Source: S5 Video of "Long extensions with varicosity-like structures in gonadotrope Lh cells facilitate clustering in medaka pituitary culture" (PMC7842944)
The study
The authors examine the cell extensions of luteinizing hormone-producing pituitary cells (Lh cells) of the fish medaka (Oryzias latipes), in intact pituitaries and in dissociated primary cultures, and test how the hormone Gnrh1 affects them.

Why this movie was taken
It is the baseline for the Gnrh1 experiment. It shows a primary pituitary culture from one-year-old transgenic females, tg(lhb:hrGfpII), about 24 h after seeding on poly-L-lysine-coated glass, during the 10 min immediately before Gnrh1 was added; no Gnrh1 is present. Green is Gfp made under the lhb promoter; it marks Lh cells and fills the soma and extensions. It does not show where the hormone itself is. Other pituitary cell types are not labelled. Single panel, planar confocal projection, 20 frames, one every 30 s. No clock or scale bar is visible in the frames supplied. The caption cites both Fig 8A and Fig 9A; 9A is probably a misprint.

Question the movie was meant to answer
What, if anything, changes in the shape of untreated Lh cells and their extensions over about 10 min, and in which parts of the cell?

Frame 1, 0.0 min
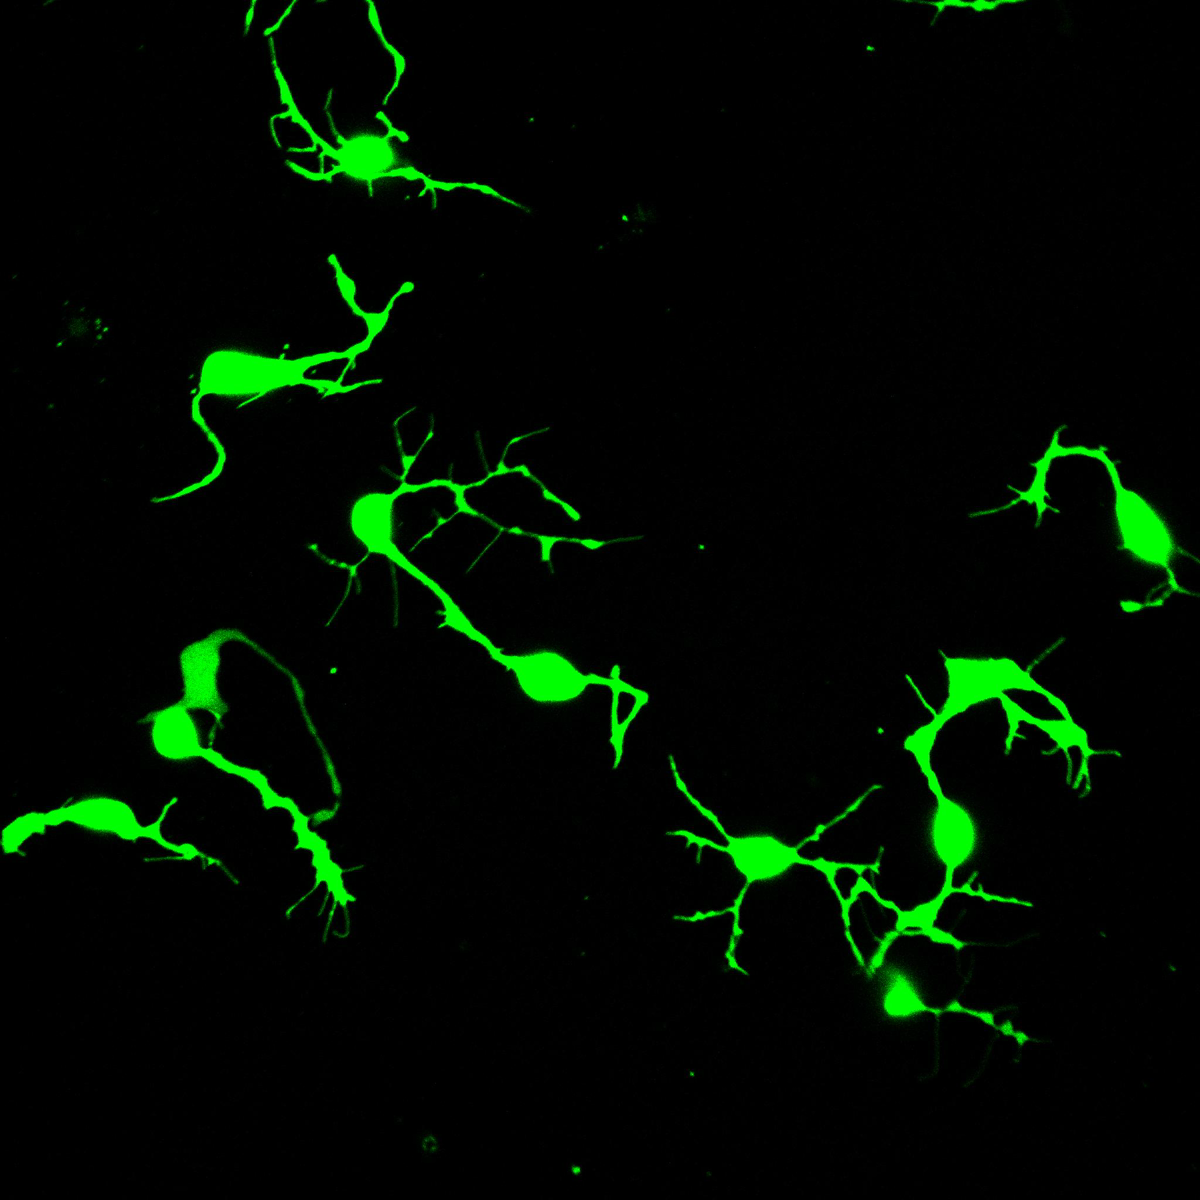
A day after being dissociated and seeded, these medaka Lh cells have spread on the poly-L-lysine and now bear elaborate extensions, without any Gnrh1 present. Gfp made under the lhb promoter fills rounded or spindle-shaped somata, thick primary processes, and much thinner side branches and tips, so it reports cell shape rather than stored or released hormone. Some cells are nearly bipolar, while others branch in several directions. Swellings along the processes could hold organelles or simply more cytoplasm. One soma is much dimmer than its neighbour, probably because it expresses less reporter.

In the fish pituitary, Gnrh from hypothalamic neurons normally drives gonadotropes, through receptor and calcium signalling, to secrete Lh, which acts on the gonads. Here that input and the surrounding tissue are gone, so the cells show what they can do on their own and through contact with one another. Several extensions reach other Lh cells, and a thick process appears to join two somata in the centre, but Gfp cannot show whether these are functional junctions; unlabelled cells may also be touched.

The thin, hair-like protrusions resemble actin-based filopodia and are the likeliest parts to move within minutes, with thicker shafts, probably microtubule-supported, changing more slowly. One frame cannot show whether any are growing or retracting; the next ten minutes set the baseline for Gnrh1.

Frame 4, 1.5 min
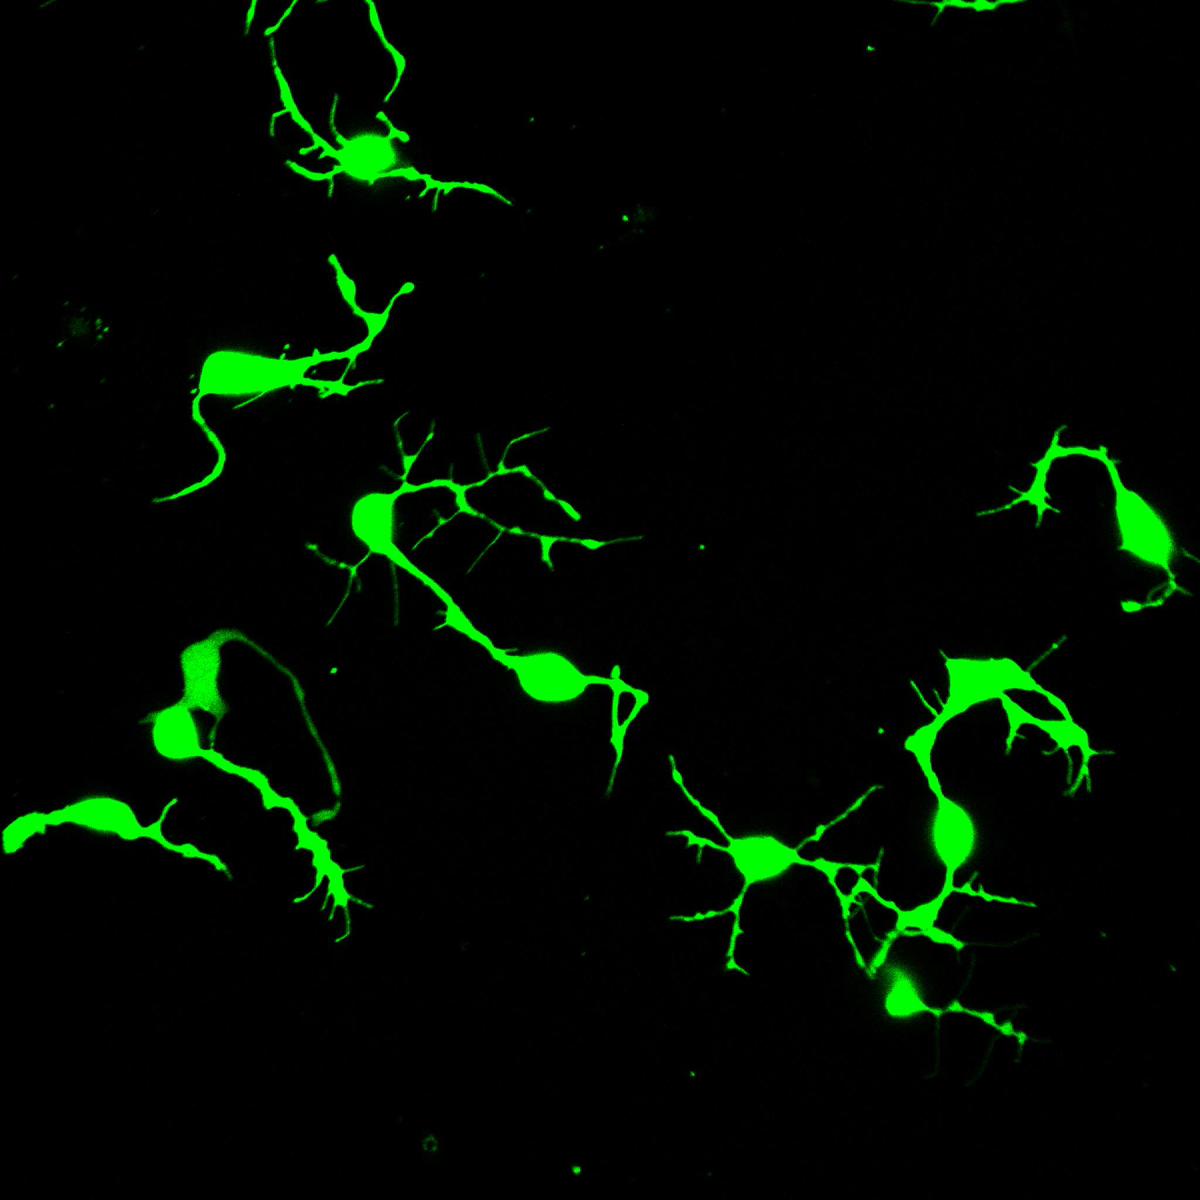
Untreated Lh cells are already remodelling their thinnest endings, with no Gnrh1 needed, while their somata and main shafts hold still. The lower of the two joined central cells pushes a fine tip out from its looped distal process, lengthening it steadily over the 1.5 min. Others withdraw: the spindle cell near the edge loses its fine side hairs within the first half-minute, and the uppermost cell's long tapering process shortens. At the spiky end of the cell beside the dim one, filopodium-like hairs shorten, shift and appear at new positions, so gain and loss run side by side.

This speed suits actin filopodia, in which tip polymerization competes with rearward flow and disassembly, probably letting cells sample nearby substrate and neighbours; Gfp shows neither actin nor adhesion. Thinness alone does not predict motion, though: most fine hairs on the upper central cell barely change, perhaps because they are better anchored. The thick process between the two central somata is also stable.

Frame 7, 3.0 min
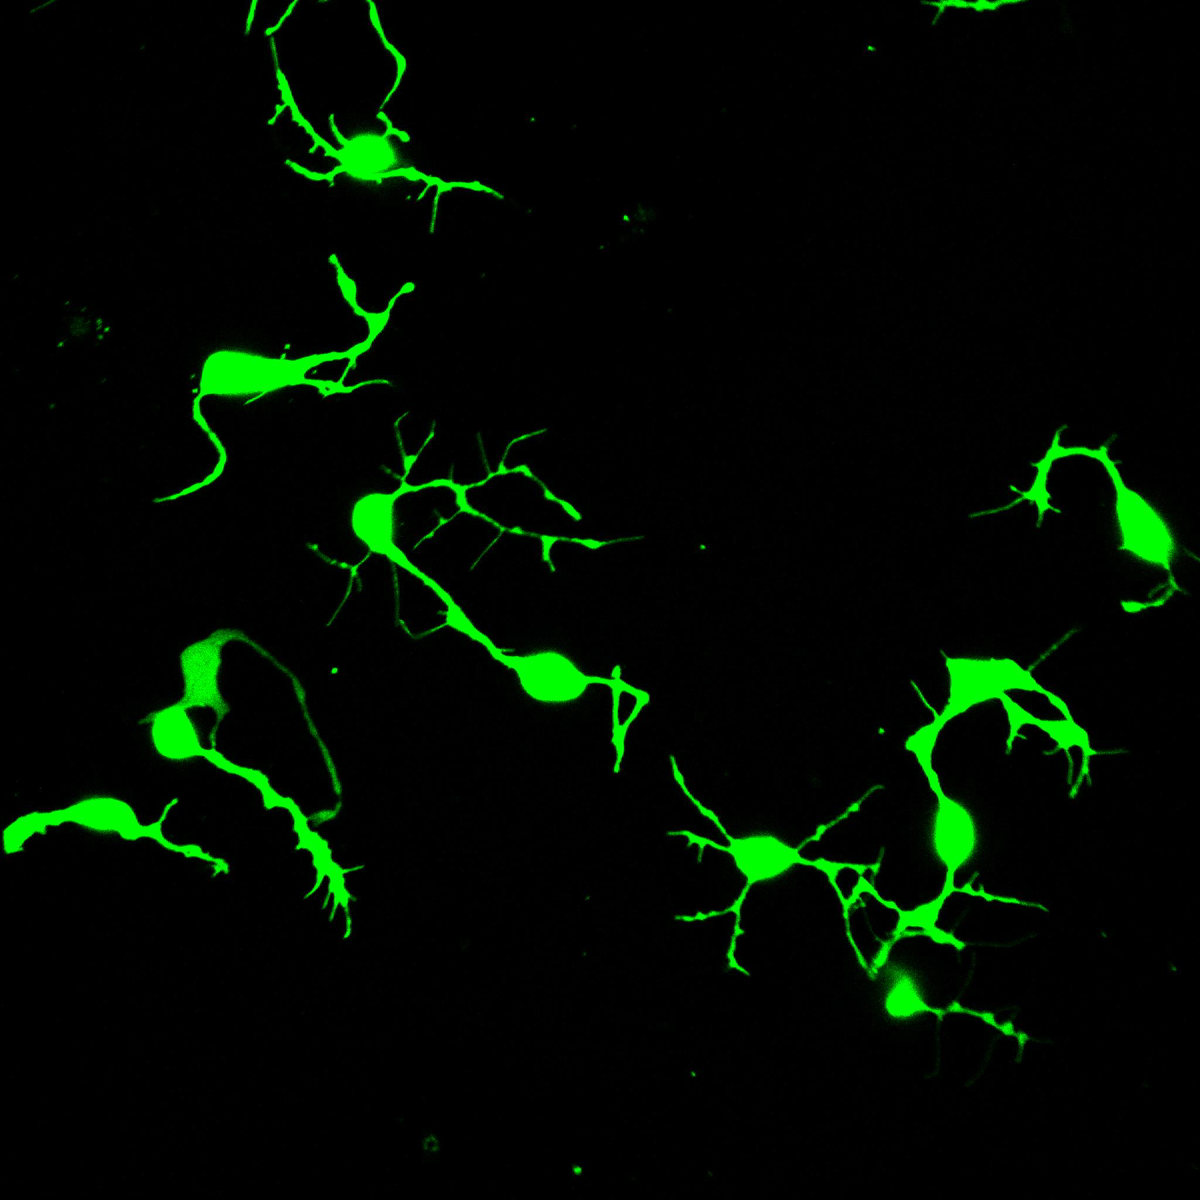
The Lh cells keep extending and withdrawing their fine protrusions, and individual tips can reverse within a minute or so. The tip that had been growing from the looped central process now pulls back steadily. The spindle cell near the edge shoots out a long, thin filament within 30 s, holds it briefly, then loses it by 3.0 min, leaving a short, knobby end. Such speed fits actin filopodia that collapse when they fail to anchor, though Gfp cannot show that cause.

One new protrusion lasts longer: the swelling on the shaft between the two central somata sends out a filament that meets the hair hanging from the upper soma by 2.5 min, and the two remain aligned. Adhesion may be stabilising them, but simple overlap is possible, and both may belong to the same cell.

Elsewhere, the uppermost cell lengthens a side hair while the spiky ending loses reach. Somata and main shafts hold their shape.

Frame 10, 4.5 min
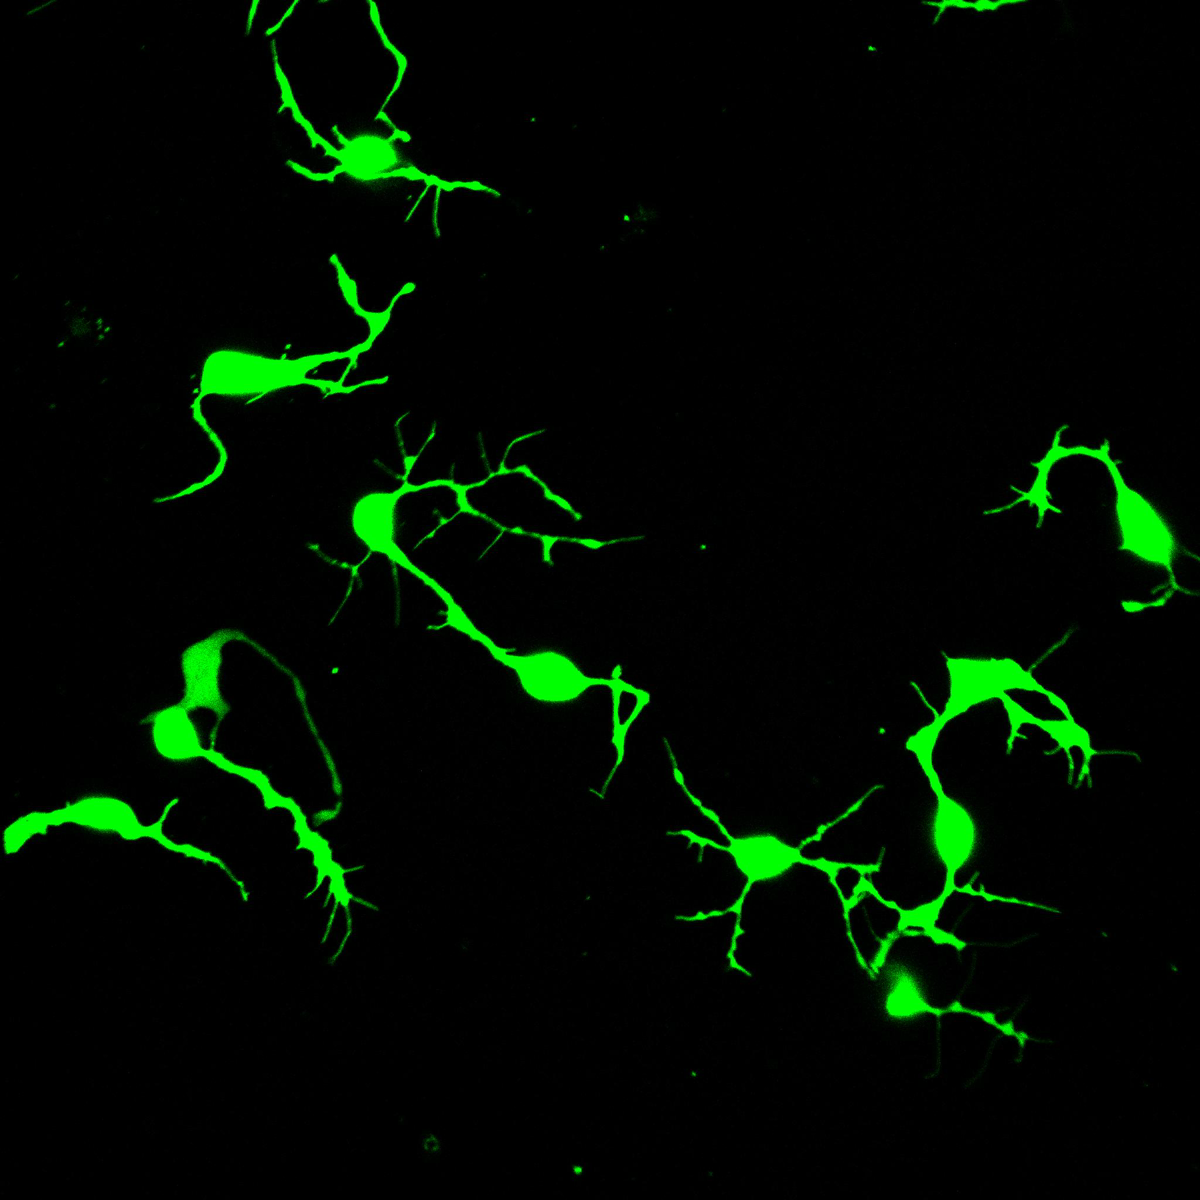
The Lh cells keep cycling the same fine endings through growth and withdrawal, so part of the baseline is repeated probing at fixed sites with little net gain. The spindle cell near the edge draws out a long filament by 4.0 min, then shortens it to a small terminal knob by 4.5 min. The looped central process regrows a fine, hooked tip and the spiky ending regains splayed hairs. The curved-process cell and the forked cell each push out a tip, then pull it back.

Contacts turn over as well. The filament from the shaft swelling still reaches the upper soma's hair at 3.5 min, but by 4.0 min it has collapsed to a stub while the hair stays, so these were separate protrusions, probably weakly held. Meanwhile the process arching down to the uppermost soma, which began the movie with a small gap, meets the bulb-ended stub there by 3.5 min; at 4.5 min a fine tip shows just past the bulb, as if sliding over it. The dim cell's blunt ending loses its thin bridge to the neighbour's shaft by 4.5 min.

Such local, unsynchronised reversals suggest that each tip's own actin balance and grip set its behaviour, rather than a cell-wide signal. Somata and main shafts remain stable.

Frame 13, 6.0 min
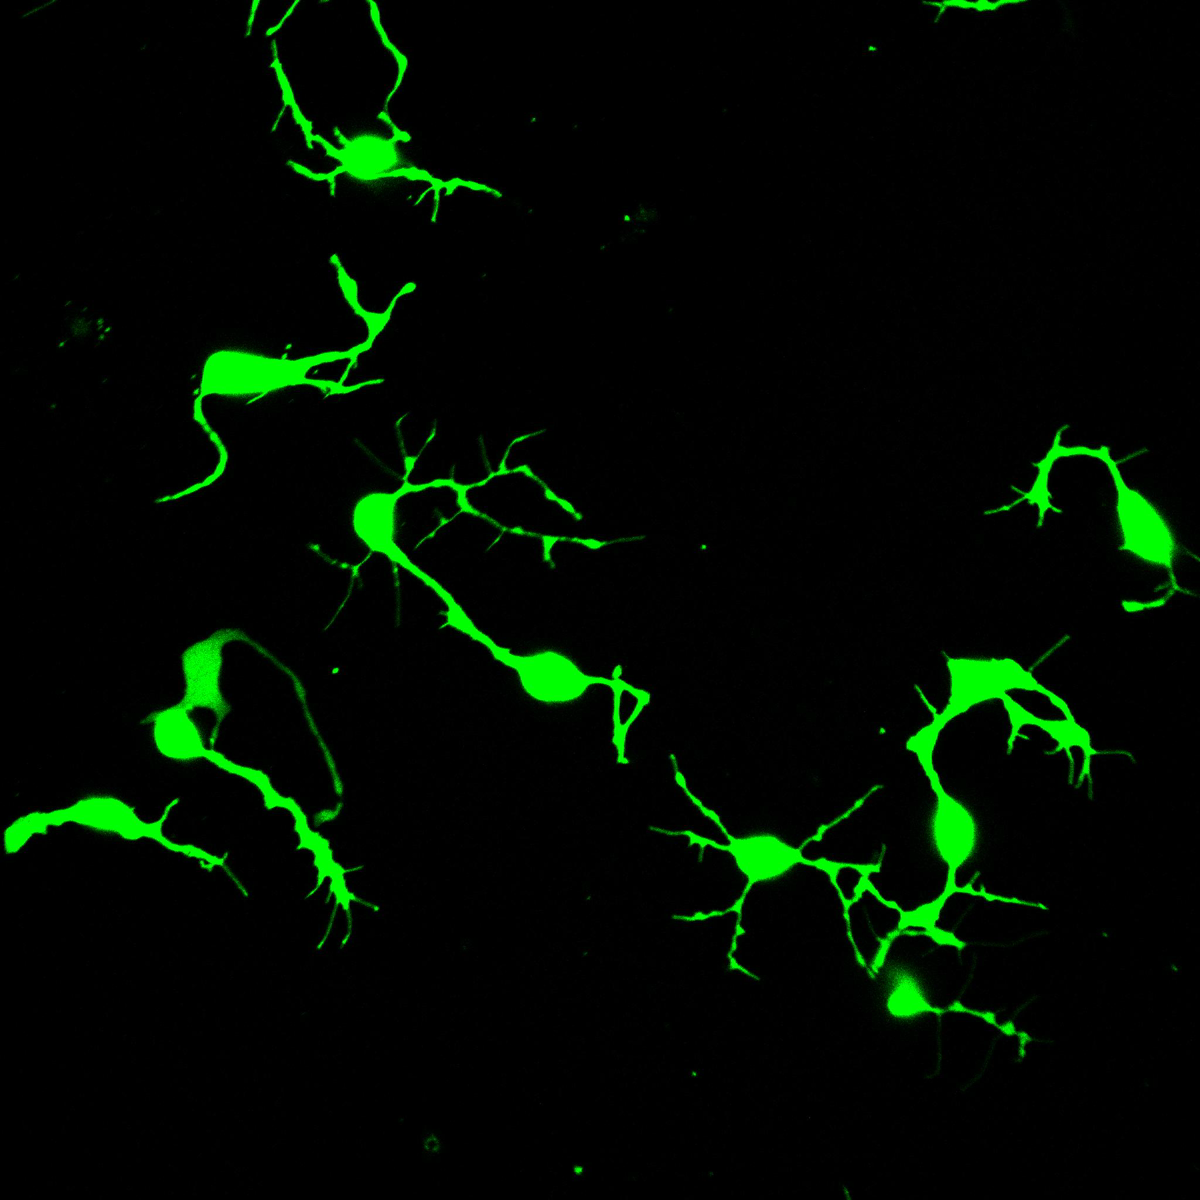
The Lh cells keep extending and withdrawing fine protrusions without Gnrh1, and even one cell's branches move in opposite directions. On the multipolar cell, one fine tip shortens while a neighbouring branch lengthens, mostly in the last half-minute. The uppermost cell likewise draws in the hairs of one process while new short hairs sprout on others. If a soma-wide calcium or volume change drove this, matched movement would be expected; local differences in actin assembly and adhesion fit better, though Gfp cannot separate the two.

The looped central process withdraws its hooked tip step by step to a small blunt foot, its third reversal. The spindle cell near the edge pulls back by 5.0 min, then regrows a thin filament. New growth also occurs: the curved-process cell puts out a side hair, and the upper central cell lengthens one at its soma. The tip of the arching process slides along the bulb it touches, which suits two separate endings better than one continuous neck.

One thicker part now moves. At 6.0 min the uppermost cell's thick process kinks sideways near the soma, by about half its own width. That could be a shaft buckling under local tension or two overlapping processes slipping. Other shafts and the somata hold their shape.

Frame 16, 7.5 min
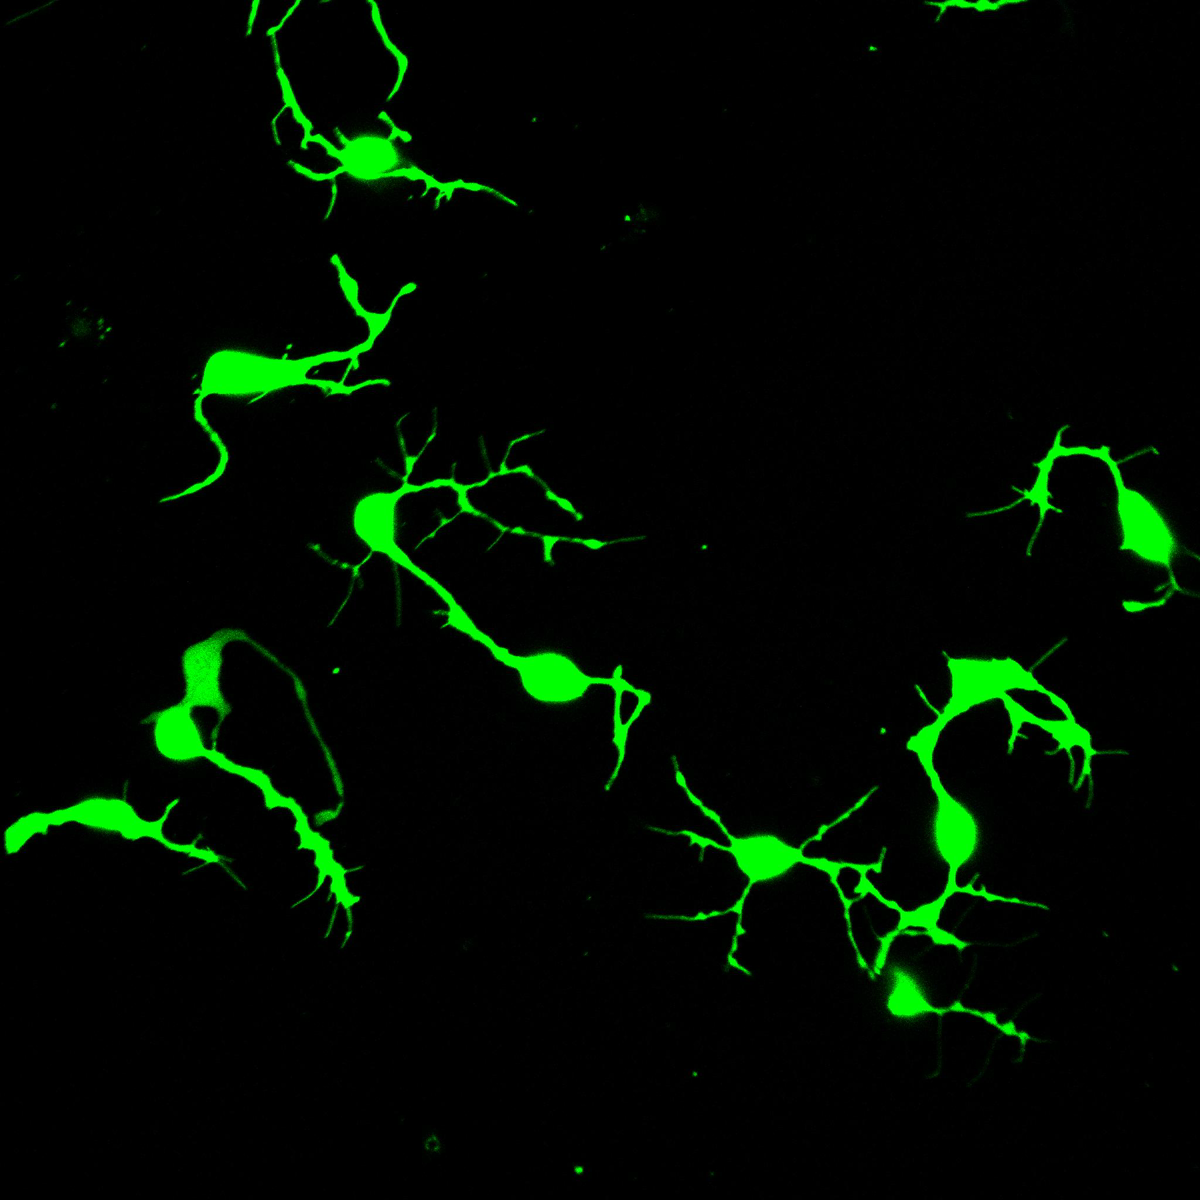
The Lh cells' fine tips now bend as well as lengthen and shorten, which suggests that some are barely attached to the glass. The looped central process shoots out a fine tip by 6.5 min, gaining about two-thirds of a soma length in 30 s, swings its end sharply sideways by 7.0 min, and points outward again by 7.5 min. The spindle cell near the edge crumples its filament into a kinked knob, then regrows it with new side hairs. Filopodia can buckle or pivot when rearward actin pull is not resisted by adhesion, and in other cell types their actin core also twists and sweeps the tip (PMC8960877); fluid drag could swing a free tip too.

The curved-process cell lengthens two terminal hairs, and the multipolar cell extends two neighbouring side branches. The uppermost cell trades hairs on one process for a longer tip.

Contacts change as well. The arching process still touches the stub at the uppermost soma at 7.0 min and is clear of it at 7.5 min; because its tip had slid along the bulb, parting of two endings fits better than a broken neck. The thick process on the same cell keeps its kink, now nearly one shaft width, and its far tip comes to touch the hooked process beyond it by 7.0 min. Other shafts and somata hold.

